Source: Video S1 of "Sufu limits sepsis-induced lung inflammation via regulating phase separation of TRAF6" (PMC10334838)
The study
The authors study TRAF6, a ubiquitin ligase that signals downstream of Toll-like receptors, and the Hedgehog pathway protein Sufu in inflammation caused by bacterial lipopolysaccharide (LPS). They use macrophages, mice and cultured human cells to ask how TRAF6 behaves during signalling.

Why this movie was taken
It is the PBS-treated (no LPS) condition of a photobleaching (FRAP) experiment; a companion movie shows LPS-treated cells. The cells are a stable HEK293-derived reporter line (HEK-Blue hTLR4, carrying TLR4, MD-2 and CD14) expressing GFP-TRAF6. Green is GFP-tagged TRAF6. Single panel, live imaging on a Leica TCS SP8 STED 3X microscope: 5 images before the bleach, then 80 after it, every 1.5 s; the printed clock runs from 0 to 126 s. The arrow marks the TRAF6 signal that was photobleached. Scale bar 5 µm. The file was matched to Video S1 by file order, frame count and clock; the frames do not print the treatment.

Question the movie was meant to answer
After bleaching, does the GFP-TRAF6 signal at the arrow change over time, and if so how much and how fast?

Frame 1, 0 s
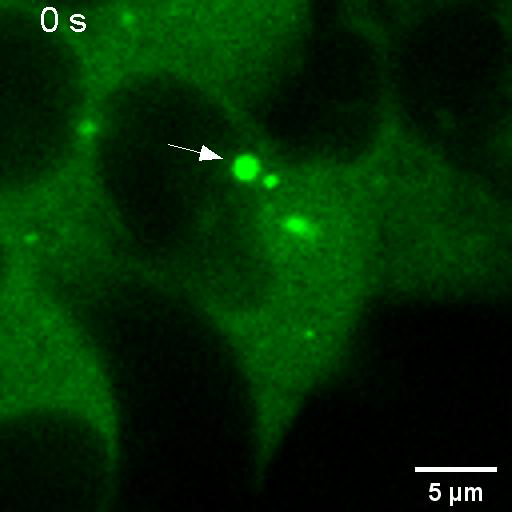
These HEK293-derived cells hold TRAF6 in two pools before any bleaching: a dilute one spread through the cytoplasm and a concentrated one in compact bodies. GFP-TRAF6 is diffuse across the cytoplasm and much weaker in the large oval areas that are probably nuclei. The body at the arrow is round and sits at the edge of one of these areas beside a smaller body; an elongated one and several fainter spots lie elsewhere. Its core is saturated, so its starting level is underestimated, and its apparent width of about 1.6 µm is probably exaggerated; its unsaturated edges would also fit a brighter body about 1 µm wide.

From other work, TRAF6 forms trimers through its C-terminal half and dimers through its RING end, and this mismatch is proposed to build honeycomb-like lattices (PMC12776124). TLR4 normally recruits it through MyD88 and IRAKs, and it then makes K63-linked ubiquitin chains that activate TAK1 and NF-κB signalling. Here no LPS was given, so these bodies exist without added ligand; expression of the tagged protein may favour them. Roundness fits a liquid-like condensate, but a solid aggregate, a vesicle-associated cluster or a p62 body, which can recruit TRAF6 in other cells (PMC5340530), could look similar.

Bleaching will destroy the GFP signal without removing the protein. Any lasting return of signal should then come mainly from unbleached TRAF6 entering from the cytoplasm or, if bleaching is partial, mixing within the body.

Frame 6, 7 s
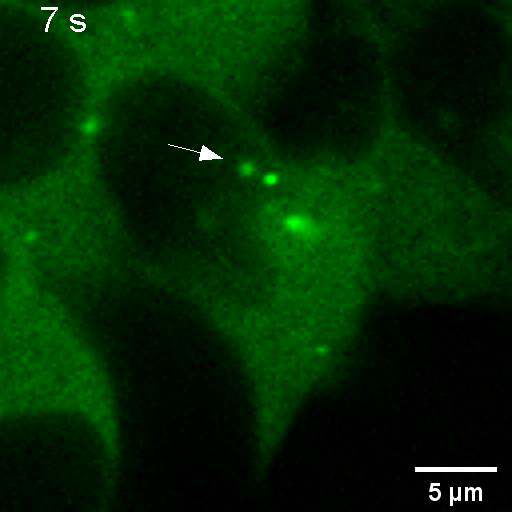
Bleaching has switched off most of the GFP in the arrowed body, but the TRAF6 itself is probably still there in dark form. The body held its size and brightness through 6 s, so TRAF6 was neither assembling nor dispersing noticeably beforehand; it dropped abruptly by 7 s to a dim spot at the same place. The smaller apparent size therefore reflects lost fluorescence, not a shrinking body.

The adjacent body, about 1.6 µm away, stays bright, as do the elongated body and the surrounding cytoplasm. The cell thus keeps a fluorescent TRAF6 supply that could exchange with the bleached body. The residual spot is probably incompletely bleached protein, although very fast entry before this image could contribute. Recovery should be judged from this level, not from zero.

A small spot elsewhere in the cytoplasm shifts about 1.3 µm, mostly toward the end. This fits diffusion or vesicle-linked transport, which the movie cannot separate.

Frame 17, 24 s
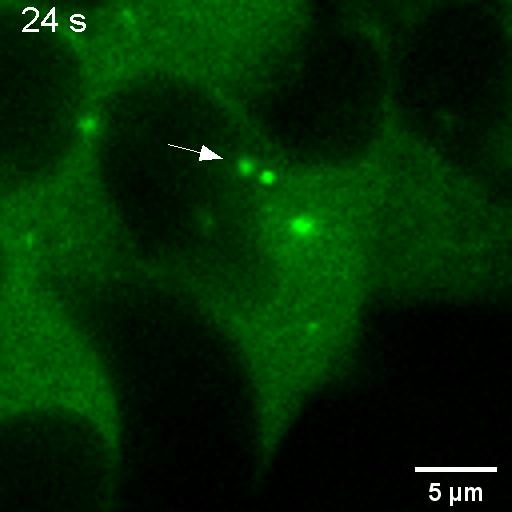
The bleached body regains a small amount of fluorescent TRAF6 quickly and then stalls. Its signal starts rising in the first images after bleaching, is about a quarter above the first dim image by 15 s, and stays there to 24 s. That returns only about an eighth, at most, of what bleaching removed, and the body remains dimmer than its neighbour although it was the larger of the two before. The neighbour and the body beside another nucleus change little, so focus explains little of this early gain. A loosely held fraction of TRAF6 may be exchanging; alternatively, some GFP may be leaving a reversible dark state, which in other work gives a false fast phase within seconds (PMC4169462).

Fluorescent TRAF6 is still plentiful in the nearby cytoplasm, and a soluble protein of this size would normally diffuse across 1-2 µm within seconds. Supply is therefore probably not limiting; more likely, most bleached TRAF6 is held by multivalent contacts or crosses the body's surface slowly. This does not settle its material state, because in other condensates slow whole-body recovery can coexist with fast internal mixing (PMC9758202).

The two adjacent bodies stay separate, with no fusion or obvious dimming of the neighbour. The small spot deeper in the cytoplasm approaches the elongated body until about 20 s and then turns partly back, ending about 1.6 µm nearer, which fits wandering better than directed transport.

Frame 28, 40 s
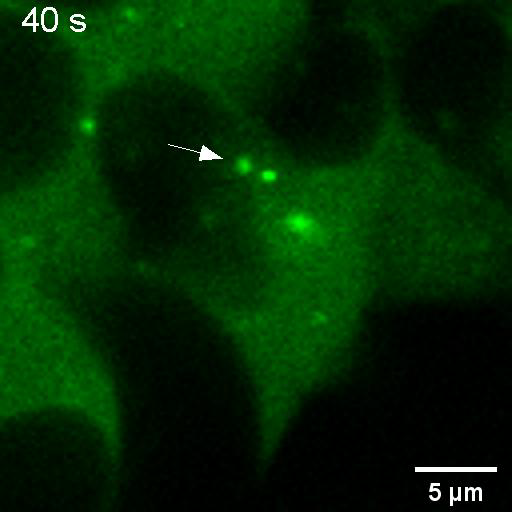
TRAF6 in the bleached body shows no clear further exchange: about 33 s after the first dim image, its signal remains close to the 24 s level and below that of its neighbour. The small early gain has therefore not grown into a sustained recovery. Over this interval, most of the bleached TRAF6 probably stayed in the body, keeping its sites occupied while fluorescent TRAF6 remained available in the surrounding cytoplasm. A gel-like or solid assembly would do this, but so would a fluid one with a slow surface; exchange over minutes also remains possible.

The two adjacent bodies stay separate, without fusing. The unbleached elongated body looks slightly more spread by 40 s, so a slight tilt or focus change could hide a small recovery at the arrow.

The small spot deeper in the cytoplasm is lost by 27 s, and a faint one appears about 0.7 µm away at 40 s. If it is the same spot, it probably left the focal plane and returned rather than dissolving and re-forming.

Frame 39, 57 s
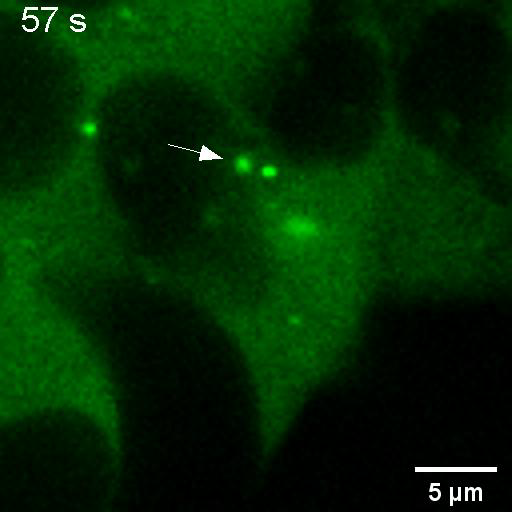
The bleached body is probably regaining fluorescent TRAF6, but only slowly. By 57 s, about 50 s after the first dim image, its signal is modestly brighter and fuller than at 40 s, roughly 45% above the first dim image, though its core is still weaker than its neighbour's. If this gain is real, a few bleached molecules are leaving and fluorescent cytoplasmic TRAF6 is taking their sites. That would fit an assembly with a slow mobile fraction better than a fully inert aggregate, so the 40 s plateau may have been only a pause.

Focus is the main caveat. In the same interval the unbleached elongated body loses about 40% of its core brightness, while an unbleached body beside another nucleus becomes roughly a quarter brighter and more compact. Such opposite changes point to tilt or drift, so part of the gain at the arrow could have the same cause; the immediate neighbour changes little.

The two adjacent bodies stay about 1.6 µm apart without merging. A small cytoplasmic spot appears by 51 s and moves about 1.2 µm by 57 s, ending about 0.9 µm nearer the elongated body; its identity with the 40 s spot, roughly 2.7 µm away, is uncertain.

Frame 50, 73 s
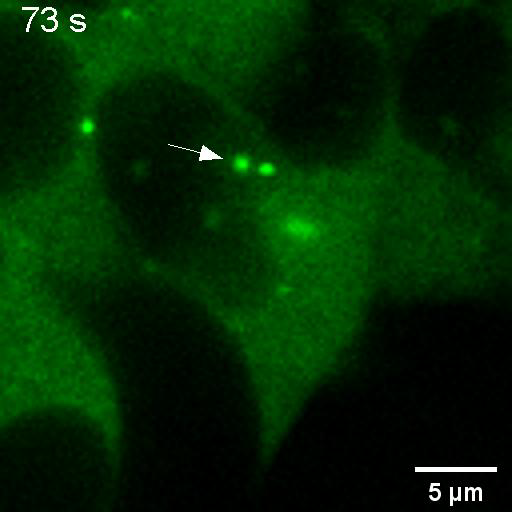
The bleached body gains more fluorescent TRAF6 in a short rise around 60-63 s and then holds it. At 73 s, about 66 s after the first dim image, its signal is about 10% above the 57 s level and roughly 60% above the first dim image, and its core has become almost as bright as its neighbour's. The new level persists for about 10 s, so it is not a passing flicker; slow entry of fluorescent TRAF6 as dark molecules leave is the likely cause. Most binding sites are probably still held by dark TRAF6, because well under half of the lost signal has returned. The unbleached body beside another nucleus also brightens further, so continuing drift could account for part of the rise.

The two adjacent bodies remain about 1.5-1.6 µm apart without merging. The elongated body persists at its lower brightness.

The small cytoplasmic spot wanders, reversing direction and fading briefly near 66 s, and ends about 2 µm nearer the elongated body. If it is one spot, this irregular path suggests diffusion or intermittent tethering rather than steady motor transport.

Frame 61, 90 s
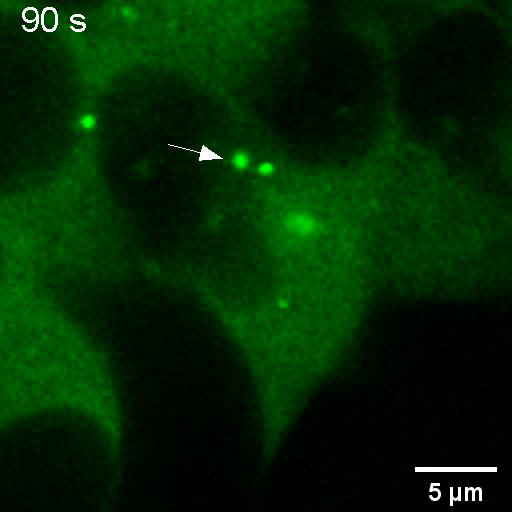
The bleached body is holding its regained fluorescent TRAF6 and probably adding a little more. By 90 s, about 83 s after the first dim image, its signal is about 6% above the 73 s level and broader than its neighbour's. Its core has now reached the brightest level the recording can display, as its neighbour's has, so their cores can no longer be ranked and further gain there would be undercounted. This fits slow replacement of dark TRAF6 by fluorescent molecules from the cytoplasm, over tens of seconds to minutes. The added gain is close to the flicker, and the unbleached body beside another nucleus brightens by a similar proportion, so focus may account for some of it.

The two adjacent bodies remain about 1.6 µm apart without merging, so they are probably stiff, tethered or simply not in contact.

The small cytoplasmic spot stays nearly still until 81 s, shifts about 1 µm away from the elongated body by 84 s, then wavers. Its reversal weakens any idea that it was being delivered to that body, and again suggests diffusion or intermittent tethering.

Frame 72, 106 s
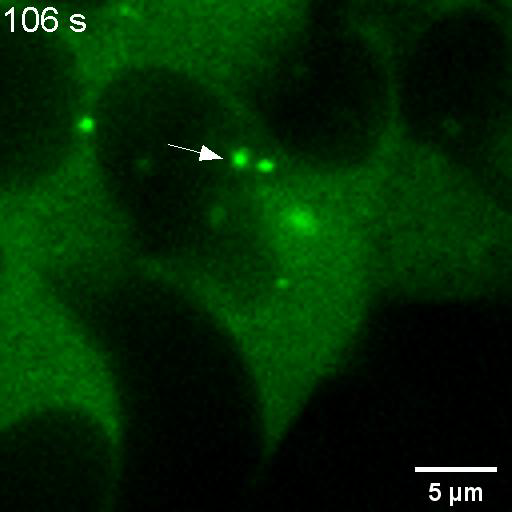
TRAF6 exchange in the bleached body has slowed to the point where no further gain can be seen. At 106 s, about 99 s after the first dim image, its signal matches the 90 s level within flicker and is broader than its neighbour's, but far below what the body showed before bleaching. The regained fluorescence persists, so some sites have probably turned over, while a sizeable share of TRAF6 seems to remain bound and dark. A slowly exchanging assembly with a limited mobile fraction still fits best. Saturation, before bleaching and now slightly in the recovered core, prevents a reliable estimate of that fraction and could hide a small gain, and the elongated body's changing brightness again shows that focus is still shifting.

The adjacent bodies remain about 1.6 µm apart, without fusing.

The small cytoplasmic spot only jitters until about 100 s, then moves roughly 1.1 µm toward the elongated body by 106 s. This pause and second reversal again suggest diffusion or intermittent tethering, although a short motor-driven run is possible.

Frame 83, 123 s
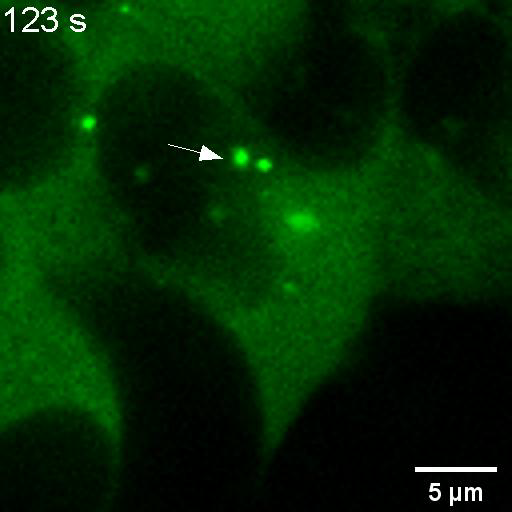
TRAF6 in the bleached body keeps exchanging slowly, so the apparent stop at 106 s was not a final plateau. By 123 s, about 116 s after the first dim image, its signal is about 10% above the 106 s level and close to twice the first dim image. Focus is unlikely to explain this rise, because the immediate neighbour and the elongated body change little and the unbleached body beside another nucleus dims slightly. Fluorescent TRAF6 entering as dark molecules leave is the simplest cause.

Over the whole recording, fluorescence returned slowly and only in part: no more than about 40% of what bleaching removed, and less if the saturated starting level was much higher. A fully inert aggregate is therefore unlikely; a slowly exchanging assembly fits better, whether gel-like or fluid with a slow surface. The neighbour was smaller before bleaching, so similar brightness does not mean complete recovery; the mobile fraction remains uncertain.

The two adjacent bodies are still separate, about 1.4-1.5 µm apart. The small cytoplasmic spot steps sideways about 0.5 µm and fades after 114 s, probably by slipping partly out of focus, without nearing the elongated body.

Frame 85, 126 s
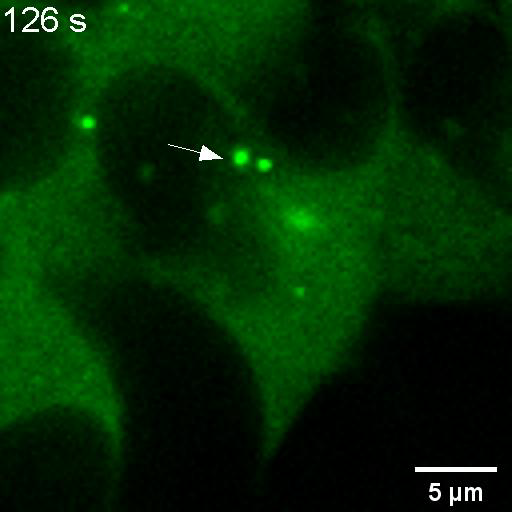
The bleached body shows no further measurable exchange in these last 3 s, which is expected if TRAF6 turns over across tens of seconds to minutes. At 126 s, about 119 s after the first dim image, it keeps its regained fluorescence and remains slightly larger than its neighbour, with both cores at the limit of what the recording can display. Because the signal holds while the unbleached elongated body dims again, the 123 s level does not depend only on a moment of better focus. The recording ends without a clear plateau, so it supports slow, partial recovery but cannot fix the mobile fraction.

The adjacent bodies remain separate, about 1.5 µm apart.

The small cytoplasmic spot moves about 0.8 µm, mostly sideways relative to the elongated body, and becomes more compact and brighter. Its return supports the earlier reading that it had slipped partly out of focus rather than dissolved. The short step fits diffusion or intermittent tethering, and does not establish directed transport.

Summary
In these HEK293-derived cells, GFP-TRAF6 exists as a dilute cytoplasmic pool and as compact bodies, present although no LPS was given. From other work, TRAF6 forms trimers through its C-terminal half and dimers through its RING end, so such bodies could be multivalent lattices (PMC12776124); expression of the tagged protein may favour them. The arrowed body was stable through 6 s. Bleaching had removed most of its signal, about 70% of what the display shows, by 7 s, while its neighbour and the cytoplasm stayed fluorescent. Since the protein probably remained in place, regained signal should mainly report fluorescent TRAF6 entering, or mixing with any unbleached remainder. The body gained about a quarter by 15 s, then paused to about 40 s. It rose again between about 45 and 63 s, when focus was also shifting, gained little more to 106 s, and rose once more by 123-126 s, when its unbleached companions did not. It never merged with its neighbour. Slow exchange through long-lived contacts fits best. Recovery of a whole bleached body cannot by itself separate a gel from a fluid with a slow surface (PMC9758202).

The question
Yes: the GFP-TRAF6 signal falls abruptly and then returns slowly and incompletely. By 126 s it is almost twice the first dim image, but this restores no more than about 40% of the visible loss. The true share is lower, because the body was saturated before bleaching. The early gain is complete within about 8 s and may partly be GFP leaving a reversible dark state (PMC4169462); the rest takes tens of seconds to minutes. A reliable half-time and mobile fraction cannot be given: the starting level and the recovered core are saturated, focus shifted, and no plateau was reached; a single exponential gives roughly 40-70 s but describes the steps poorly. In the companion LPS movie the bleached pair of bodies regains about half of its visible loss within about 10 s and about two thirds by the end. That is in line with faster exchange after LPS, but one target per condition, with different size and bleach depth, cannot establish it.

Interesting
The arrowed body and its neighbour move together by about 0.8-1 µm while staying about 1.4-1.7 µm apart, whereas the elongated body and the body beside another nucleus move about 0.3-0.4 µm. They may share a tether, such as a membrane or cytoskeletal element, although movement of part of the cell could contribute. Confidence is moderate. Tracking them with membrane and microtubule markers, with and without nocodazole, would test this.

Faint bodies lie within the nucleus-like area: one is already just visible before bleaching, and a second appears at about 42-48 s and is clear by about 60 s. They could be nuclear TRAF6 bodies, or cytoplasmic ones above or below the nucleus. The second emerges while other bodies change focus, so it more likely came into focus than newly assembled. Confidence in their location is low. Z-stacks with a DNA and a lamin stain would settle it.

The elongated body dims between about 40 and 57 s and stays dimmer to the end, while the body beside another nucleus brightens by about half. Opposite, simultaneous changes favour tilt or drift over TRAF6 moving between them, but some loss from the elongated body is possible. Confidence is low. Z-stacks over time, with p62 and endosome markers and FRAP of each body type, would help.

